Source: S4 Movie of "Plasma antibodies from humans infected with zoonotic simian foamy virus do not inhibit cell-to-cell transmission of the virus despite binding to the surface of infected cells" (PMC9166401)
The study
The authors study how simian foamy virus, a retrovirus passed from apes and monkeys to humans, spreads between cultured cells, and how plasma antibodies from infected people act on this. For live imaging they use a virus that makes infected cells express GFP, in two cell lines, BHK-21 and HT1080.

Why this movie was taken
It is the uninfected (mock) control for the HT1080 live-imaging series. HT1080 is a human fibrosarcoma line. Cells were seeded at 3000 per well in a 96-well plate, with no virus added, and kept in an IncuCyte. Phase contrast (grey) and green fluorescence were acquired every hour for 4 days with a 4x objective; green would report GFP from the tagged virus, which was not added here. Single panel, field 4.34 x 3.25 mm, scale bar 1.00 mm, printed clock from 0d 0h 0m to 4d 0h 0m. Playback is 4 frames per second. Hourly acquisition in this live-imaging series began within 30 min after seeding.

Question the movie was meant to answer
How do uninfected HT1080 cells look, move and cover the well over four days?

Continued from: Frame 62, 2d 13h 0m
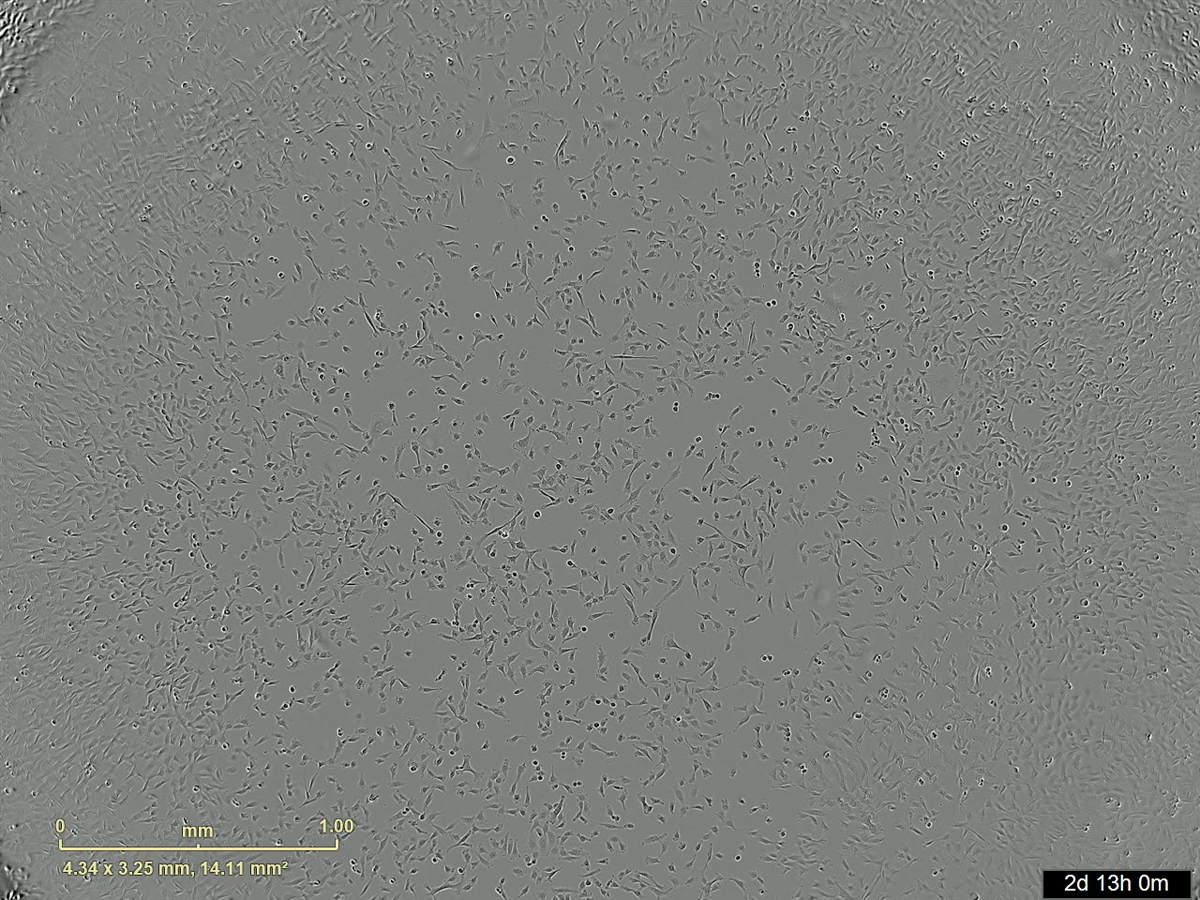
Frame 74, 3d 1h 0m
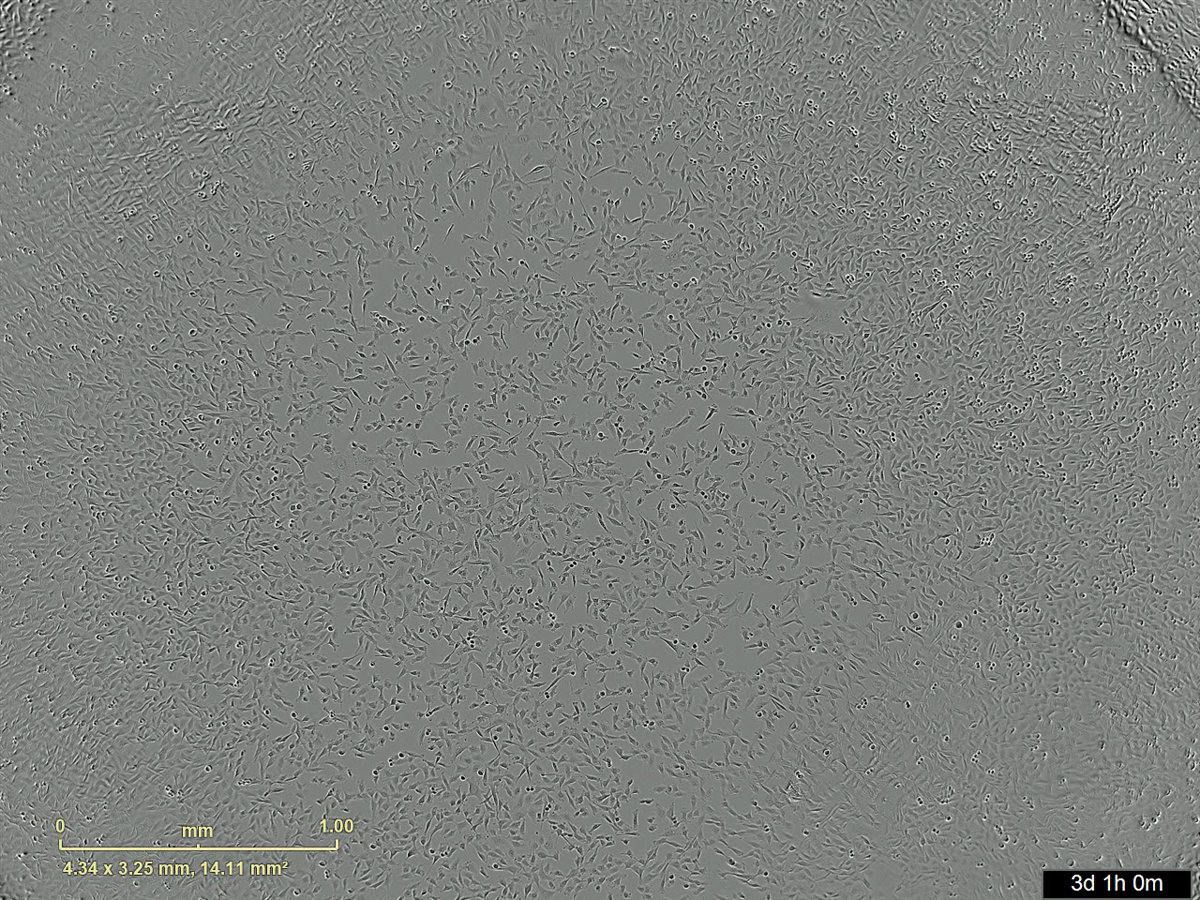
The HT1080 cells are closing the remaining space, as division keeps adding cells and the right-hand crowd extends farther into the interior. Density rises by about three-quarters in these 12 h, still close to a 16 h doubling. The front advances without a sharp edge: gaps between separate cells fill in, rather than a cohesive sheet sliding forward. That suits a mesenchymal line, whose cells probably make weak, short-lived contacts, and the central ground gains by much the same fraction as the crowd, so local division probably does most of the filling.

In the crowd, cells now look shorter and more closely packed, probably because neighbours limit how far each can spread, with aligned patches persisting nearer the margins. Bright rounded cells and doublets remain common there, particularly toward the upper right. Many are probably mitotic, but cells loosening or dying under crowding would look similar. Coarse, crossing textures near the upper corners could be cells overlapping, though well-edge optics prevent a firm reading.

Central cells also become denser but keep bare gaps and mixed directions. In the right interior, the broad granular cell stretches arms over roughly 300 µm at 69–71 h, then shortens to a flat, speckled territory some 150 µm across at 73 h while the crowd closes around it. It remains single, so it is probably a polyploid or multinucleated cell. With no GFP, dense packing, rounding and such a giant form are part of the uninfected baseline.

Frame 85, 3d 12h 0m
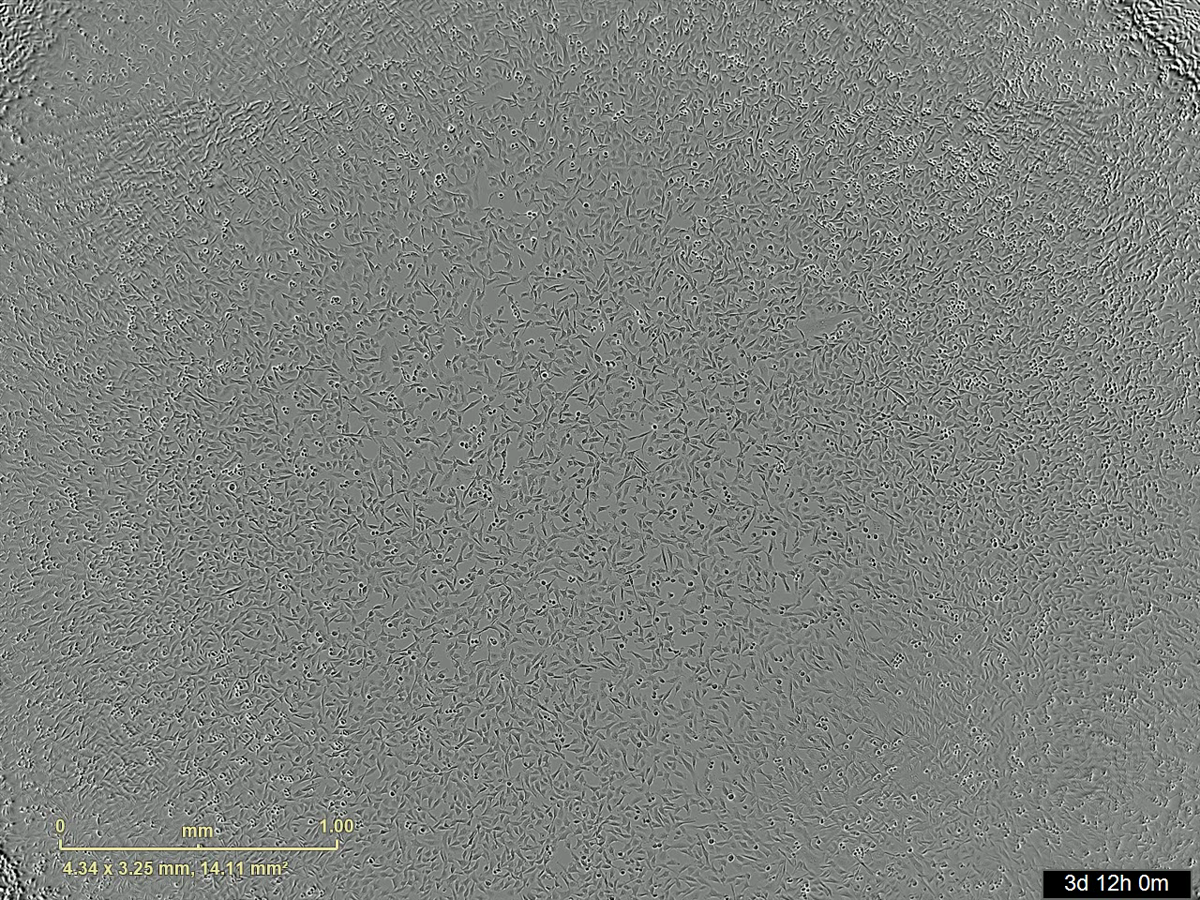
The HT1080 cells are now filling the centre, the last open territory, while the right-hand crowd becomes more compact. Over 11 h the large central gaps shrink to narrow spaces between separate, variously oriented cells, probably mainly through local division. The count rises by about 40%, less than in the previous 12 h and least in the right-hand crowd, so growth may be starting to slow where cells are packed, although overlapping cells are also undercounted there. Bright rounded cells become more numerous in that crowd, some in tight clusters. Many may be mitotic, but clusters could also be loosely attached or dying cells lifted above their neighbours.

The giant flat cell persists for the whole interval, roughly 150–200 µm across, changing from a broad polygon to a drawn-out wedge while its surroundings fill. The crowd grows around it without replacing it, and a speckled, probably perinuclear, region moves with it, so it is a cell and not a bare gap. It has not divided at hourly sampling. In other tumour lines, polyploid or multinucleated giant cells likewise stop forming colonies but stay alive and metabolically active (PMC5923373), though its nuclei cannot be counted here. With GFP still absent, such a form arises without added virus.

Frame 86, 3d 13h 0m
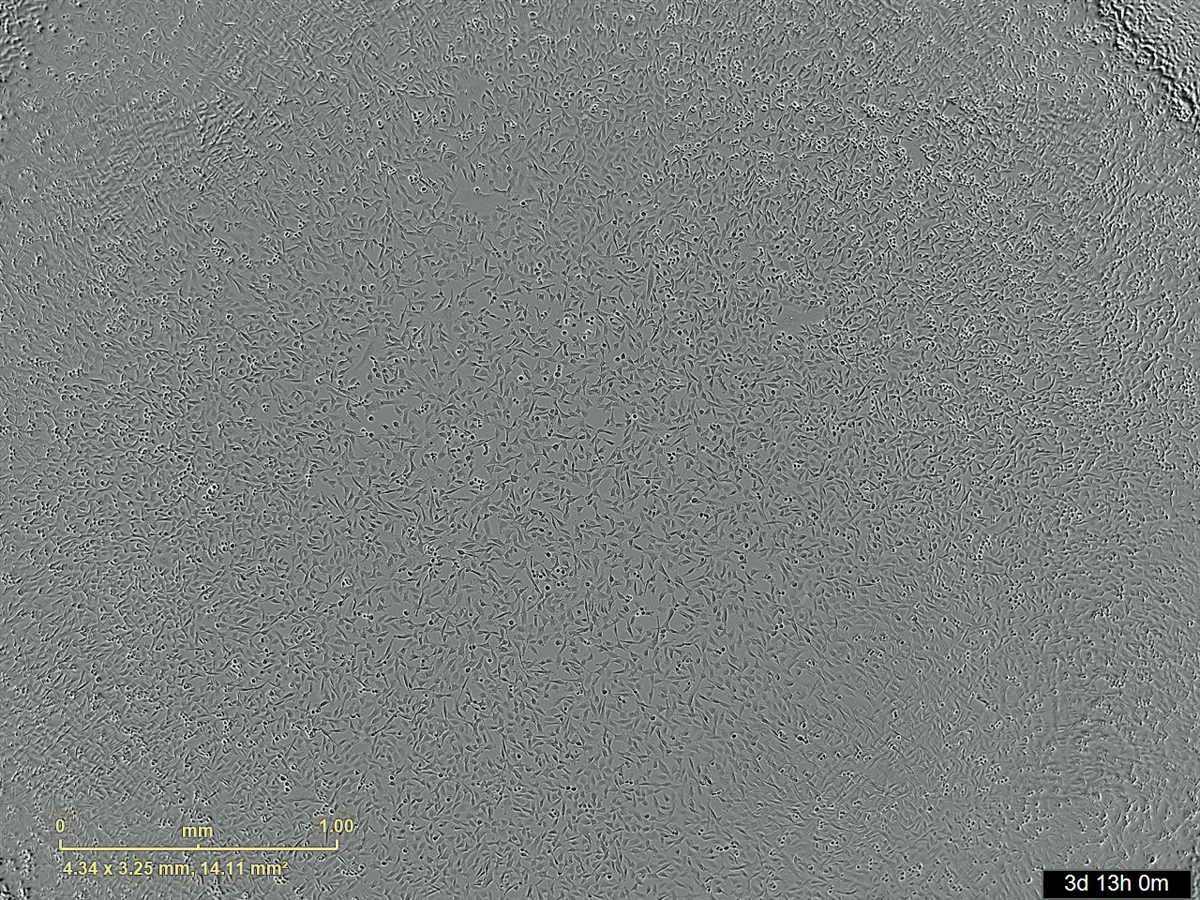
The HT1080 layer is still crowded and dynamic, with no measurable gain in cover over one hour. That is too short against a doubling time that was about 16 h while space was open. The well edge and the cells shift together by roughly 85 µm, so this is a field offset, not migration.

Allowing for that, the upper right-hand crowd looks locally less even: a small smooth opening, about 100 µm across, is clearer beside clusters of bright, rounded cells. Cells there may be pulling in and weakening their integrin grip as myosin tension rises under crowding. Mitotic rounding, a flat cell or altered focus near the well edge could look alike, so this is not yet evidence of detachment.

The giant flat cell persists but appears blunter and shorter, just under 200 µm, its drawn-out end apparently withdrawn. A bright granule now stands out near the middle of it and can serve as a marker of the same cell. Rear retraction would fit, though neighbours moving over its tip could produce the same outline. GFP remains absent.

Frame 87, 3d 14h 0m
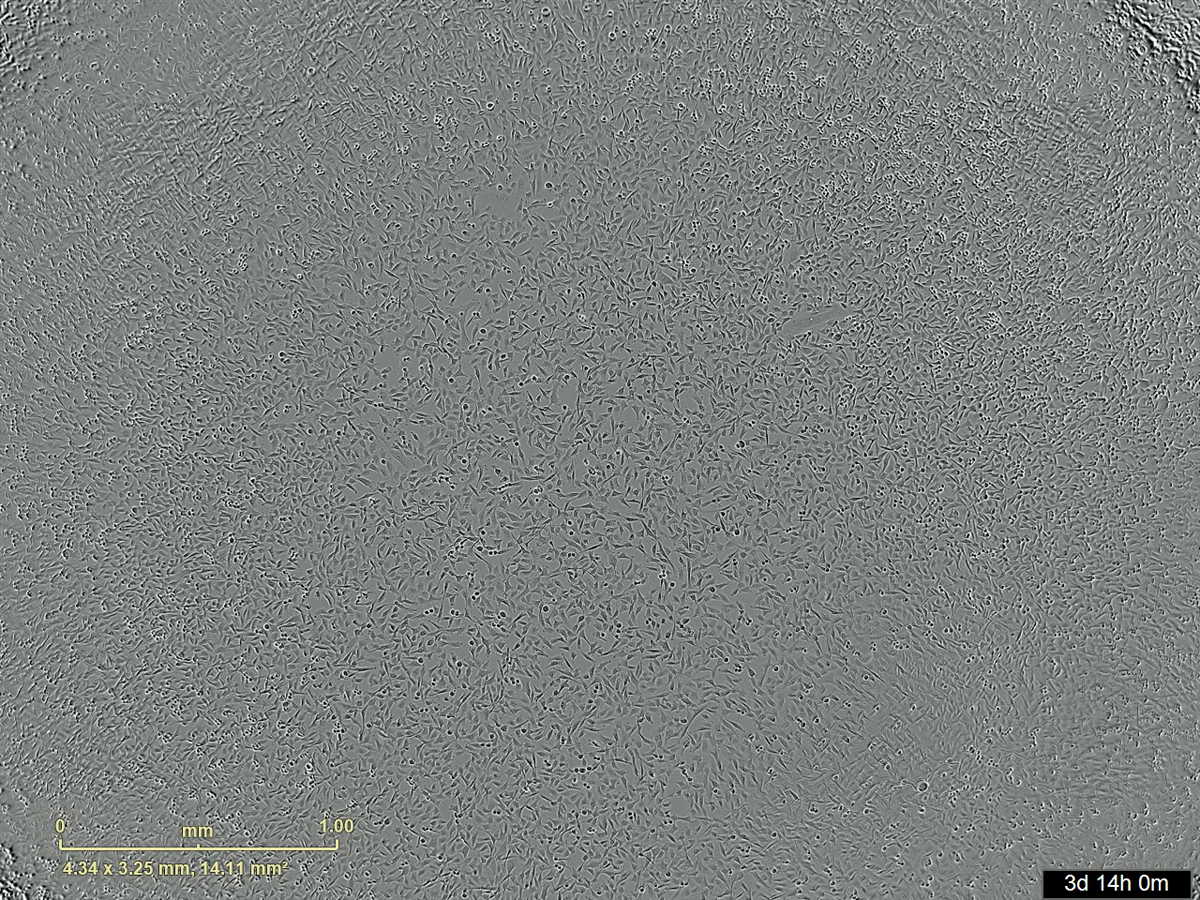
The HT1080 layer remains crowded and motile, and its giant flat territory is elongating again. After allowing for another field offset of nearly 100 µm, this territory has gone from a blunt form about 200 µm long to a spindle of roughly 250–300 µm, with tapered ends and fine granules inside. Extension within an hour suggests one very large, living cell, with actin protrusion pushing its ends out along a single axis while crowded neighbours probably confine its flanks. My earlier reading of tip withdrawal was therefore at most a temporary retraction, or the tip was briefly covered. Polyploidy or cell fusion could explain its size, but its nuclei are unresolved.

The small opening in the upper right crowd is no longer distinct, which weakens the idea that cells there were pulling away from the surface. Bright rounded clusters persist, so mitosis, loosening and death remain possible. Density shows no clear change, and GFP is absent.

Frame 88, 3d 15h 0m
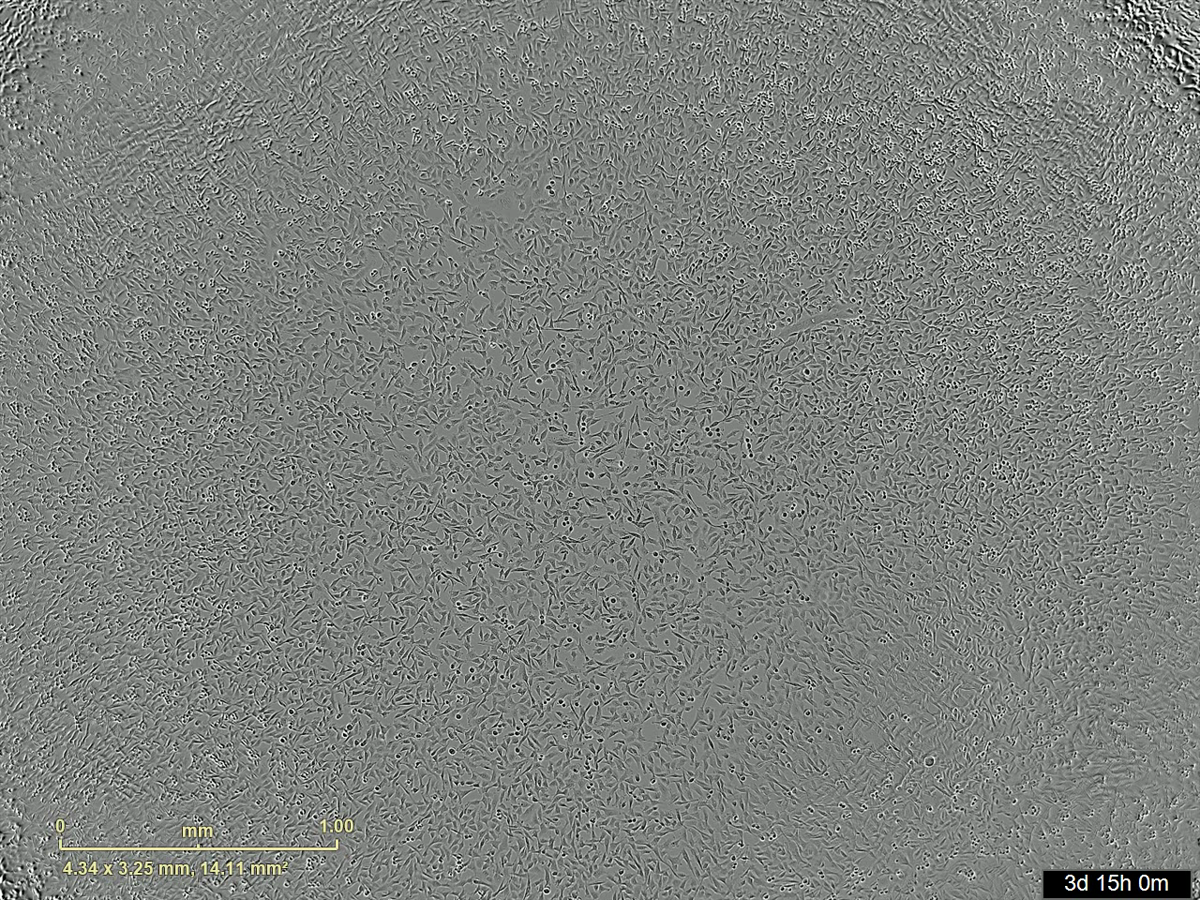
The giant flat territory continues to lengthen along the same axis while slimming at the flanks. It now spans roughly 300 µm, slightly longer than an hour ago, with the end facing the well centre drawn into a finer taper. The pale granules within it and the small rounded cells beside its other end keep about the same arrangement. This makes it more likely to be one persistent, living cell than a gap that happens to keep its outline. Actin protrusion is probably pulling it out along its axis, while myosin tension and crowding neighbours narrow its sides. Neighbours overlapping its flanks could also make it look slimmer, and its nuclei remain unresolved.

Around it, HT1080 cells rearrange without a clear gain in density. Rounded clusters and small openings persist in the right-hand crowd, so mitosis and loosening remain indistinguishable; the coarser texture near the well edge could be optical. No GFP is evident.

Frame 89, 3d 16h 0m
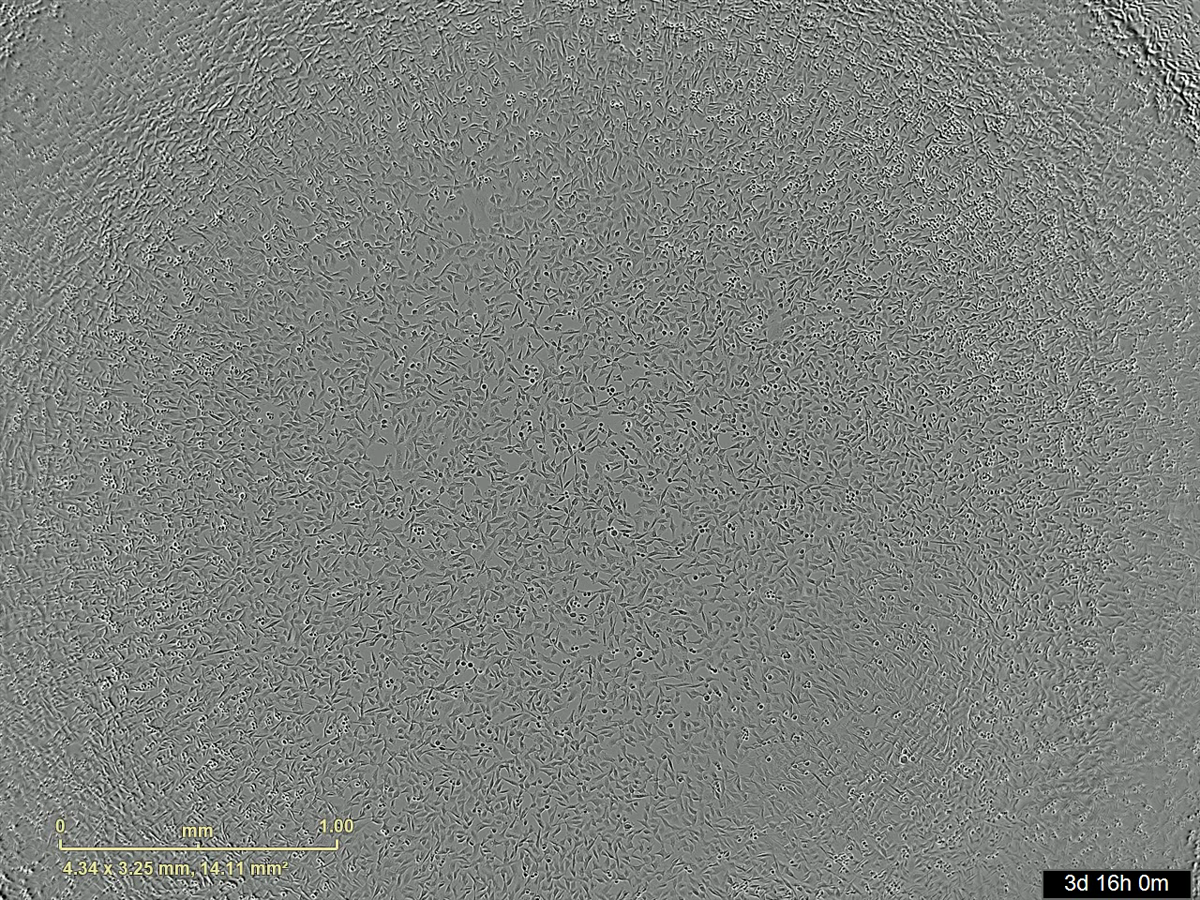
The giant flat cell is redistributing its spread area rather than letting go of one end. Allowing for another field offset of about 80 µm, the end facing the well centre has broadened into a blunt patch roughly 100 µm long. From it a narrow, speckled strip still runs back along the old axis, with pale traces reaching toward the small rounded cells that bordered the other end, so the whole may still span some 250 µm. The bright granule lies in this strip, only 15–20 µm from where it was an hour ago, which makes it very likely the same cell. Actin protrusion has probably widened the centre-facing end while myosin tension, or neighbours crawling over the thin flanks, narrows the rest. Ordinary HT1080 cells now lie across parts of the strip, so the outer end may already be partly withdrawn or only hidden.

Elsewhere crowding, rounded clusters and small openings persist. No density gain can be seen in one hour, though a change of a few percent would be missed. GFP remains absent.

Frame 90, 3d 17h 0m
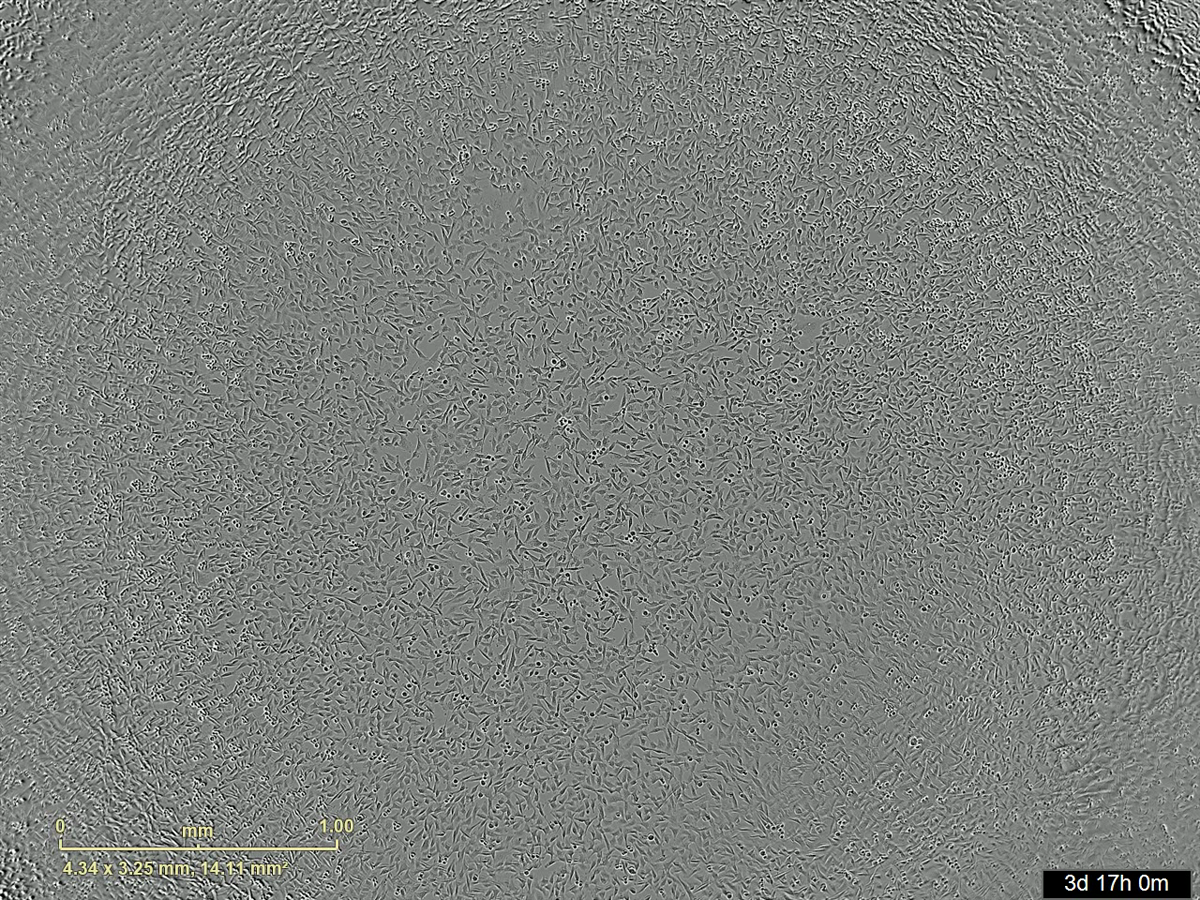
The giant flat cell has now drawn its outer part in. After another field offset of about 80 µm, the narrow strip toward the well margin can no longer be seen, and the cell forms a polygon roughly 120 µm across with pointed corners. The same bright granule and speckled region lie inside it, within about 25 µm of their place an hour ago, so the body stayed put while the outline changed. Rear adhesions probably failed under RhoA–myosin tension; membrane tension would then fall and Rac-driven protrusion could restart on several sides, with integrin adhesions anchoring the corners. Neighbours covering the strip and uncovering another flattened edge would give a similar outline. The granule makes this one persistent cell, although its nuclei cannot be counted.

In the surrounding crowd, bright rounded cells still gather in chains and clusters around small openings. These may mix mitotic cells with loosening or dying ones. Spindle and compact cells rearrange without a clear density gain within the hour, and no GFP is evident, so this clustering still belongs to the uninfected baseline.

